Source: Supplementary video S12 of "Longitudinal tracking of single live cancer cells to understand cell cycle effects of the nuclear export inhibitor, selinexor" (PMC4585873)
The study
The authors follow individual human HT1080 fibrosarcoma cells by long time-lapse microscopy to relate cell cycle stage to the response of each cell to drugs, chiefly selinexor, which binds exportin-1 (XPO1) and blocks nuclear export.

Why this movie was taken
It is one of several single-cell examples of a daughter cell born in 1 µM selinexor. The tracked cell is in the center of the field; neighbours may be visible. The cells stably express FUCCI: red (mKO2-hCdt1) marks G1-phase, red plus green (yellow to orange) marks early S-phase, and green alone (mAG-hGeminin) marks later S-phase, G2-phase and mitosis; the green probe is degraded at anaphase. Single fluorescence panel, no phase-contrast. One frame every 10 min; the printed clock runs from 0 h to 43 h. Whether 0 h is drug addition or another reference point is not stated. No scale is given for the movie.

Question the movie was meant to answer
How do the FUCCI colours and the state of a cell born in selinexor change over time, and what is its fate?

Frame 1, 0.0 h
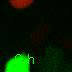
These HT1080 fibrosarcoma cells report their cell cycle position through two proteins destroyed at opposite times. In S-phase, SCF-Skp2 and related ligases remove the Cdt1 probe, which licenses no DNA itself but follows the degradation of the licensing factor. From anaphase through G1, APC/C-Cdh1 removes the geminin probe. A nucleus therefore carries Cdt1 probe in G1, both probes at early S, and geminin probe alone until division. Selinexor binds the cargo groove of XPO1, so proteins with leucine-rich export signals, including p53, p21 and FOXO factors in other work, build up in the nucleus. The movie asks whether a daughter born under that block can leave G1, replicate and divide, or instead arrests or dies.

At the start, the tracked cell's position is almost dark, with only a trace of Cdt1 signal. That fits a newborn cell that has already destroyed its geminin probe but has not yet rebuilt Cdt1, although the division itself is not seen and a dark cell could also be out of place. The neighbours are out of step: one nucleus is rich in Cdt1 probe, so in G1, while another is packed with geminin probe, so in S, G2 or mitosis. A weak, diffuse geminin signal beside it cannot be assigned to a stage.

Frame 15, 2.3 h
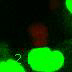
The tracked cell is in early G1 and is building up Cdt1 probe. The faint nucleus at 0 h stays in place and brightens steadily, most clearly after about 1.2 h, with no detectable geminin probe. That supports the earlier reading of a newborn cell. SCF-Skp2 activity is presumably low and APC/C-Cdh1 active, so Cdt1 probe accumulates while any new geminin probe is destroyed. The gradual rise probably reflects synthesis plus slow mKO2 maturation. A normal G1 would start the same way, so nothing here yet shows an effect of XPO1 inhibition.

The neighbour rich in Cdt1 probe gains geminin probe steadily from about 0.5 h to 1.2 h, more than doubling it while its Cdt1 probe holds, before leaving view. It is probably entering S-phase, so the culture is not uniformly blocked in G1. The geminin-positive neighbour is still bright at 0.3 h, is faint at 0.5 h and is gone by 0.7 h. Degradation at anaphase could explain this, but no separating daughters are seen, and it may have moved away. Other geminin-rich nuclei then come close to the tracked cell.

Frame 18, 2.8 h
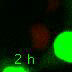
The tracked cell remains in early G1. Its nucleus holds a low level of Cdt1 probe with no detectable geminin probe, so APC/C-Cdh1 is presumably still active. The earlier rise does not clearly continue over these 30 minutes, but such a short pause is too small to read as an arrest or a drug effect.

A second nucleus nearby carries a similarly faint Cdt1 signal, so it too is probably in early G1. It could be the sister, born at the same division, but the movie has not shown that link.

The geminin-rich neighbour slides past the tracked cell within half an hour, which fits the crawling typical of HT1080 fibrosarcoma cells, although movement here is relative to a centred cell. It keeps its probe, so it has not passed anaphase while in view. Its notched outline could be a lobed nucleus or two touching nuclei; the saturated signal hides any boundary.

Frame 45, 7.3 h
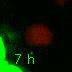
The tracked cell stays in G1 and keeps adding Cdt1 probe. The pause noted at 2.8 h was temporary: its nucleus changes little to 4.3 h, brightens by about 40% to roughly 6 h, then holds near that level to 7.3 h while growing somewhat larger, without detectable geminin probe. The cell is therefore still making protein, and APC/C-Cdh1 probably remains active while SCF-Skp2 stays low. If XPO1 cargoes such as p53 and p21 are being trapped in this nucleus, they could be holding back CDK2 and S-phase entry. An untreated HT1080 cell filmed for the same study stayed free of geminin probe for only about 5 h, so this G1 is already on the long side, although one cell does not define the normal range.

The nucleus shifts between oblique, upright and broad outlines yet stays whole, which probably reflects cytoskeletal forces as the cell moves and gives no sign of apoptotic fragmentation.

Another G1 nucleus, rich in Cdt1 probe, edges into view from about 6 h; it could be the suspected sister, but its identity is not continuous. Geminin-rich neighbours come and go without a visible division.

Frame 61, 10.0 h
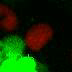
The tracked cell is still in G1 about 10 h into the movie, and its nucleus is slightly richer in Cdt1 probe than at 7.3 h. It shows no detectable geminin probe, so synthesis continues while APC/C-Cdh1 probably stays active, and S-phase entry is not yet visible. The wait is now about twice the 5 h that an untreated cell of the same study spent before regaining geminin probe. A p53/p21 brake strengthened by trapped nuclear cargo would fit this, but the movie measures neither protein. The nucleus turns and changes outline but remains whole.

A second G1 nucleus with a similar Cdt1 level moves past from 7.8 to about 9 h and largely leaves view. The similar level fits a cell of similar age, possibly the sister. A curved, indented G1 nucleus seen at 10.0 h may be the same cell, bent by its own cytoskeleton or by crowding.

A compact, blurred geminin-positive body appears against the tracked nucleus at 9.7 h, slides along it at 9.8 h, and by 10.0 h lies as a weaker haze against the saturated geminin-rich neighbour. The haze is therefore probably a separate rounded or out-of-focus cell or cell piece passing over, and gives no evidence that the neighbour has lost its nuclear envelope. No division is visible.

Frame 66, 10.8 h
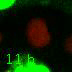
The tracked cell is still in G1. Its whole nucleus keeps a clear Cdt1 signal, slightly weaker at 10.3 to 10.7 h than at 10.0 h, and carries no geminin probe above background, so APC/C-Cdh1 probably remains active and nothing yet points to S-phase entry.

The curved G1 neighbour crawls past and nearly leaves view by 10.8 h. Once fully visible, it encloses a Cdt1-poor spot, so the indentation noted earlier may instead be a nucleolus excluding the probe, or a hole or fold. A different G1 nucleus edges in on the opposite side from 10.5 h, so at least two neighbours share the tracked cell's state.

The geminin haze fades within about 20 minutes while the adjacent geminin-rich nucleus stays bright, as expected if it belonged to the separate body that had slid past. A nucleus briefly at the edge carries both probes, suggesting early S-phase, though overlapping cells could look the same.

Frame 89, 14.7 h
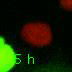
The tracked cell is still in G1, now nearly 15 h into the movie. Its nucleus steps up in Cdt1 probe by about a quarter near 11.5 h, then fluctuates without a sustained rise, as expected if synthesis and loss are now nearly balanced. It holds no geminin probe above background, so APC/C-Cdh1 probably remains active. An untreated HT1080 cell of the same study ran from one division to the next in about 15 h, so this cell has spent roughly a whole normal cycle in G1, which is clearly prolonged. Trapped nuclear p53, p21 or other XPO1 cargoes could be restraining CDK2, but this movie measures none of them.

The nucleus rounds, then broadens, perhaps enlarging or flattening slightly, and stays intact. The second G1 nucleus, first seen on the far side from the curved one, crawls around it without gaining geminin probe. Another neighbour, rich in geminin probe, appears to carry some Cdt1 probe too, suggesting S-phase and that the block is not uniform, though saturation or overlap could mimic this.

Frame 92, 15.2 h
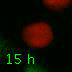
The tracked cell remains in G1, with no S-phase entry in this half hour. Its nucleus keeps a steady Cdt1 signal and no geminin probe above background, so APC/C-Cdh1 is probably still active. The nucleus becomes rounder, then slightly broader again, without shrinking or breaking up, so nothing suggests apoptosis. Thirty minutes adds little to the case for a drug-prolonged G1.

The other G1 nucleus moves along the edge of view and also stays free of geminin probe, so two nearby cells share this state, although descent from one mother is still unproven.

The geminin-rich neighbour recedes between 14.8 and 15.0 h while its nucleus stays bright, then is gone at 15.2 h, leaving a faint haze. Crawling away explains this best; anaphase degradation cannot be excluded for the last step, but no daughters are seen. A weak geminin patch persists elsewhere at the edge and could be a cell with little probe or glow from one outside view.

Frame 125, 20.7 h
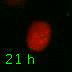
The tracked cell is still held in G1 at nearly 21 h, well past the 15 h or so that an untreated cell of the same study took for a whole cycle, so the case for a prolonged G1 or arrest is now strong. Its nucleus keeps the Cdt1 probe throughout, dips slightly near 17 h, then brightens to about 45% above its 15.2 h level by 20.7 h. No geminin probe rises above background, so APC/C-Cdh1 probably remains active and CDK2 low. Nuclear trapping of p53, p21 or other XPO1 cargoes could sustain this, but FUCCI cannot separate a slow G1 from quiescence or early senescence.

The rising probe suggests that the cell is still making protein, though part of the rise may come from its nucleus narrowing. The nucleus turns from broad to a narrower, upright oval without fragmenting, so death is not evident. A small Cdt1-poor patch at 18.0 and 20.7 h may be a nucleolus.

The neighbouring G1 nucleus has left view by 16.0 h. A geminin-rich neighbour, probably the one lost at 15.2 h, is back and still bright from 15.5 to 16.2 h, so crawling rather than anaphase degradation probably explains its absence. It is gone again by 17.0 h, with no division seen.

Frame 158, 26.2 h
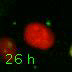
The tracked cell remains in G1 at 26 h and is still accumulating Cdt1 probe in bursts. After its rise to 20.7 h the nuclear signal eases back slightly, stays level from about 22 to 24 h, then brightens by about 30% to 26.2 h without detectable geminin probe. Continued synthesis with low SCF-Skp2 activity and active APC/C-Cdh1 would explain this, making imminent S-phase unlikely. Nuclear retention of CDK inhibitors or their activators remains a plausible cause, but arrest could still be reversible. The nucleus turns from an upright oval to a broader one, perhaps slightly larger, and stays intact; spreading or growth without division could do this.

A strongly geminin-positive neighbour appears as a diffuse glow at 22.5 h, possibly a rounded, out-of-focus cell, but no mitosis is resolved. Geminin-rich nuclei at the edge from 24.3 h appear to carry some Cdt1 probe as well, so other cells have passed G1. A G1 nucleus arrives beside the tracked cell by 25.7 to 26.2 h. The small bright spot beside the tracked nucleus at 26.2 h is more likely a vesicle or cell fragment than nuclear geminin.

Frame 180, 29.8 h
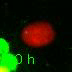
The tracked cell is still in G1 at nearly 30 h, but its Cdt1 probe is no longer building up. The signal peaks near 27.3 h, then weakens by roughly a tenth through 29.8 h. Without geminin probe, S-phase destruction of Cdt1 is an unlikely cause; slower synthesis, nuclear flattening or a focus change could explain the dip. APC/C-Cdh1 probably remains active, consistent with a lasting arrest, though still not proof of an irreversible one. The smooth, intact nucleus turns steadily from upright to nearly lengthwise, probably as the cytoskeleton pulls on it while the cell crawls.

What looks like one G1 neighbour crawls closely alongside the tracked cell, its elongated nucleus almost touching at 26.7 h, and around to its other side, suggesting that cells in this state remain motile. The small bright spots shift independently of the nucleus, supporting the vesicle or fragment reading.

By 29.8 h a lobed, intensely geminin-positive mass has arrived, with both probes at one edge. Touching or overlapping cells, or one rounded, blebbing cell, would fit; saturation prevents a choice, and neither mitosis nor death is established.

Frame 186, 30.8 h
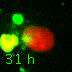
The neighbour that was unresolved at 29.8 h is probably dying, while the tracked cell stays in G1. The neighbour's lobed, geminin-rich mass separates into a small rounded body and an irregular larger one by 30.0 to 30.3 h. The larger body then compacts, with both probes concentrated in it. Apoptotic blebbing and fragmentation would explain these unequal pieces. Mitosis fits poorly, since anaphase should yield two similar daughters that degrade geminin probe, yet the pieces stay bright. Touching cells moving apart remain possible, and no death marker is present. Both probes in one body could reflect S-phase before death, mixing of overlapping cells, or autofluorescence of dying material.

From 30.5 h, geminin-channel signal appears over the tracked nucleus only on the side facing the neighbour, and gathers into a patch by 30.8 h. S-phase entry should fill the whole nucleus, so an overlying fragment or cell is likelier. Engulfment is possible but cannot be seen. The rest of the nucleus keeps its Cdt1 probe, perhaps slightly brighter, and stays intact.

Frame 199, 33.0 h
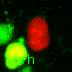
The tracked cell is still in G1 at 33 h and has not entered S-phase. The geminin-positive patch at its edge already stands out as a separate rounded body beside the nucleus at 31.0 h, overlaps it again at 31.7 to 31.8 h, slides along its lower edge at 32.0 h and lies clear of it by 32.3 h. This supports an overlying fragment and weakens the engulfment idea. The nucleus keeps its Cdt1 probe and smooth outline while turning upright, so APC/C-Cdh1 probably remains active.

The neighbour has shed more geminin-positive pieces, with bead-like bodies and strands around it at 31.2 to 31.5 h, which strengthens the case for apoptotic blebbing. Its main body, carrying both probes, then smooths into an oval and looks larger by 33.0 h, with a small protrusion. Late swelling of a dying cell is possible, but so is a surviving cell, and no membrane-integrity marker decides it.

At 32.0 h two other G1 nuclei are briefly in view, so the tracked cell is not alone in this state. A rounded geminin-rich body nearby could be another cell.

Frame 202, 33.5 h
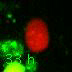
The tracked cell remains in G1 at 33.5 h. Its intact nucleus tilts slightly and straightens again, keeping Cdt1 probe throughout with no geminin probe above background. The small dip in signal is within its usual fluctuation, so the lasting arrest still fits, with no sign of death.

Beside it, a second geminin-rich body changes again. It is fairly bright at 33.0 h, dim and patchy by 33.2 h, then granular with a few bright clumps through 33.5 h. It had already brightened and dimmed repeatedly from one frame to the next between 32.3 and 33.0 h, so this is probably not a single event such as lysis. A rounded, blebbing body bobbing through focus would fit best, and a dying cell remains possible. Nuclear envelope breakdown or anaphase degradation fits poorly, because the signal recovers and no daughters appear. A different cell or debris moving in cannot be excluded.

The neighbour carrying both probes loses its small protrusion within 10 to 20 minutes and moves away, still bright and smooth. Retained probe suggests that it has not lysed, so survival remains possible despite the earlier apoptotic reading.

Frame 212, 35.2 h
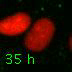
The tracked cell is still held in G1 at 35.2 h: its nucleus contains Cdt1 probe and no geminin probe above background, so APC/C-Cdh1 probably remains active. Between 34.0 and 34.3 h the nucleus tilts and narrows with a slight indentation, then broadens by 34.7 h, probably under cytoskeletal forces as the cell crawls or meets neighbours. The Cdt1 signal is modestly weaker by 35.2 h. Nuclear flattening or slower synthesis could explain this, whereas S-phase degradation should bring geminin probe.

A second G1 nucleus, richer in Cdt1 probe, arrives from 34.3 h and settles close by, and a third reaches the edge of view at 35.2 h. Several cells therefore share this state, although their ages and ancestry are unknown.

The granular geminin-rich body looks bright and more compact again at 33.8 to 34.0 h, which weakens the earlier probe-leakage reading. A blebbing, dying cell still fits its ragged outline, but so does focus change or another cell moving in. It is gone by 34.3 h, with no division seen.

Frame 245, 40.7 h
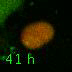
The tracked cell probably ruptures its nuclear envelope, reseals it, and then leaves G1. Its nuclear Cdt1 signal drops by a quarter within 10 min at 35.3 h and sinks to about 30% by 36.8 to 37.0 h, as a faint Cdt1 haze spreads around the nucleus. Neighbours stay bright and small spots close to it stay sharp, arguing against field-wide focus failure. The haze clears by 37.5 h as the probe returns to a softer nucleus about a third smaller, which regains its size by 39.5 h. This is too fast for new synthesis. A nuclear-targeted protein leaking and returning reports rupture and repair in HT1080 cells [PMC8657813]. The nucleus is visible in every frame, so a switch of cell is unlikely, but a cell rounding out of focus is not excluded. Blocked export drives the repair protein CHMP7 into nuclei in other work [PMC8324300], so a drug contribution is possible.

Geminin probe rises across the whole nucleus from about 37.8 h and levels off near 40 h, as at early S-phase, so APC/C-Cdh1 is probably switching off. Cdt1 probe does not decline through 40.7 h, whereas the two overlapped for under 2 h in an untreated cell. S-phase is therefore perhaps entered slowly or stalled. The rupture may have released trapped inhibitors, but that is a guess.

A broad, dim geminin-positive neighbour approaches from about 38.5 h; its stage is unclear.

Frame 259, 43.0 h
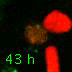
The tracked cell now dies, most likely by apoptosis, without having visibly divided. Its smooth nucleus still carries both probes at 41.3 h, and 10 minutes later it has collapsed to about half its area as two small, brighter lobes, as expected when chromatin condenses and the nucleus shrinks or breaks up. Anaphase could also give two lobes, but geminin probe should then be destroyed and two daughters should part; instead both probes persist in much the same proportion and one compact mass remains at 41.8 h. A ring of rounded blebs, relatively richer in geminin-channel signal, surrounds it by 42.0 h, probably probe escaping into a blebbing cytoplasm. The mass then becomes granular and dims through 43.0 h, which fits late membrane rupture and loss of protein.

The cell therefore dies about 3.5 h after geminin probe began to join Cdt1 probe, most simply in early S-phase, although no marker shows that DNA was being copied. The surrounding cells change between 41.3 and 41.5 h, so the link across that step is not certain, but the unusual mix of both probes in the same place makes it likely to be the same cell. Nearby G1 nuclei, rich in Cdt1 probe, stay intact, so death is not synchronous.

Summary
HT1080 cells mark their cycle position by destroying one probe at a time: APC/C-Cdh1 removes geminin probe in G1, and SCF-Skp2 and related ligases remove Cdt1 probe in S-phase. Selinexor blocks XPO1, which can trap p53, p21 and other cargoes in the nucleus and so restrain CDK2. The tracked cell is nearly dark at 0 h, as expected of a newborn, and accumulates Cdt1 probe in steps to about 27 h. It stays in G1 with an intact, turning nucleus past 33 h, whereas an untreated cell of the same study spent about 5 h without geminin probe and about 15 h in a whole cycle. From 35.3 to 37.0 h its Cdt1 probe leaves the nucleus for a surrounding haze, then returns by 37.5 h to a smaller nucleus that re-expands, probably after nuclear envelope rupture and repair. Geminin probe joins Cdt1 probe from about 37.8 h, as at early S-phase. By 41.5 h the nucleus has collapsed into compact lobes, and by 43.0 h only dim, granular remains are left, probably after apoptosis. Geminin-rich neighbours show that other cells passed G1.

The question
The movie largely answers this. The cell rises from near darkness (0 h) into Cdt1 probe alone, which it keeps until about 37.8 h (10.0, 20.7 and 33.0 h), then carries both probes for about 3.5 h (38.8 to 41.3 h), and dies without division: the nucleus collapses at 41.5 h and is granular at 43.0 h, with no separating daughters. Its G1 is several times longer than in the untreated cell, and two other selinexor-born cells of the study also spent roughly 19 h or more in G1 before dying. One untreated cell cannot prove that the drug caused the delay or the death, and both probes together suggest, but do not prove, that DNA replication began.

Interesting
First, the nucleus loses about 70% of its Cdt1 signal by 37.0 h and regains it by 37.5 h, smaller at first. Rupture and resealing of the envelope would explain this, and blocked export might contribute by drawing CHMP7 into the nucleus. Confidence is moderate, because a cell rounding out of focus could look similar. An envelope marker, a second nuclear protein and z-stacks would test it.

Second, geminin probe begins to rise within about half an hour of that recovery, yet Cdt1 probe does not fall for 3.5 h, while the overlap lasts under 2 h in the untreated cell. Rupture may have released trapped inhibitors, or entry into S-phase may have stalled and led to death. Confidence in the order is good and in the cause low. A PCNA reporter, an EdU pulse and a caspase sensor would separate these.

Third, a neighbour carrying both probes seems to shed geminin-positive pieces at 30 to 31.5 h, yet its main body is smooth and bright at 33.0 h. It may have survived blebbing, or two cells may have overlapped. Confidence is low. Membrane labelling, annexin V and a viability dye in wider-field tracking would decide.

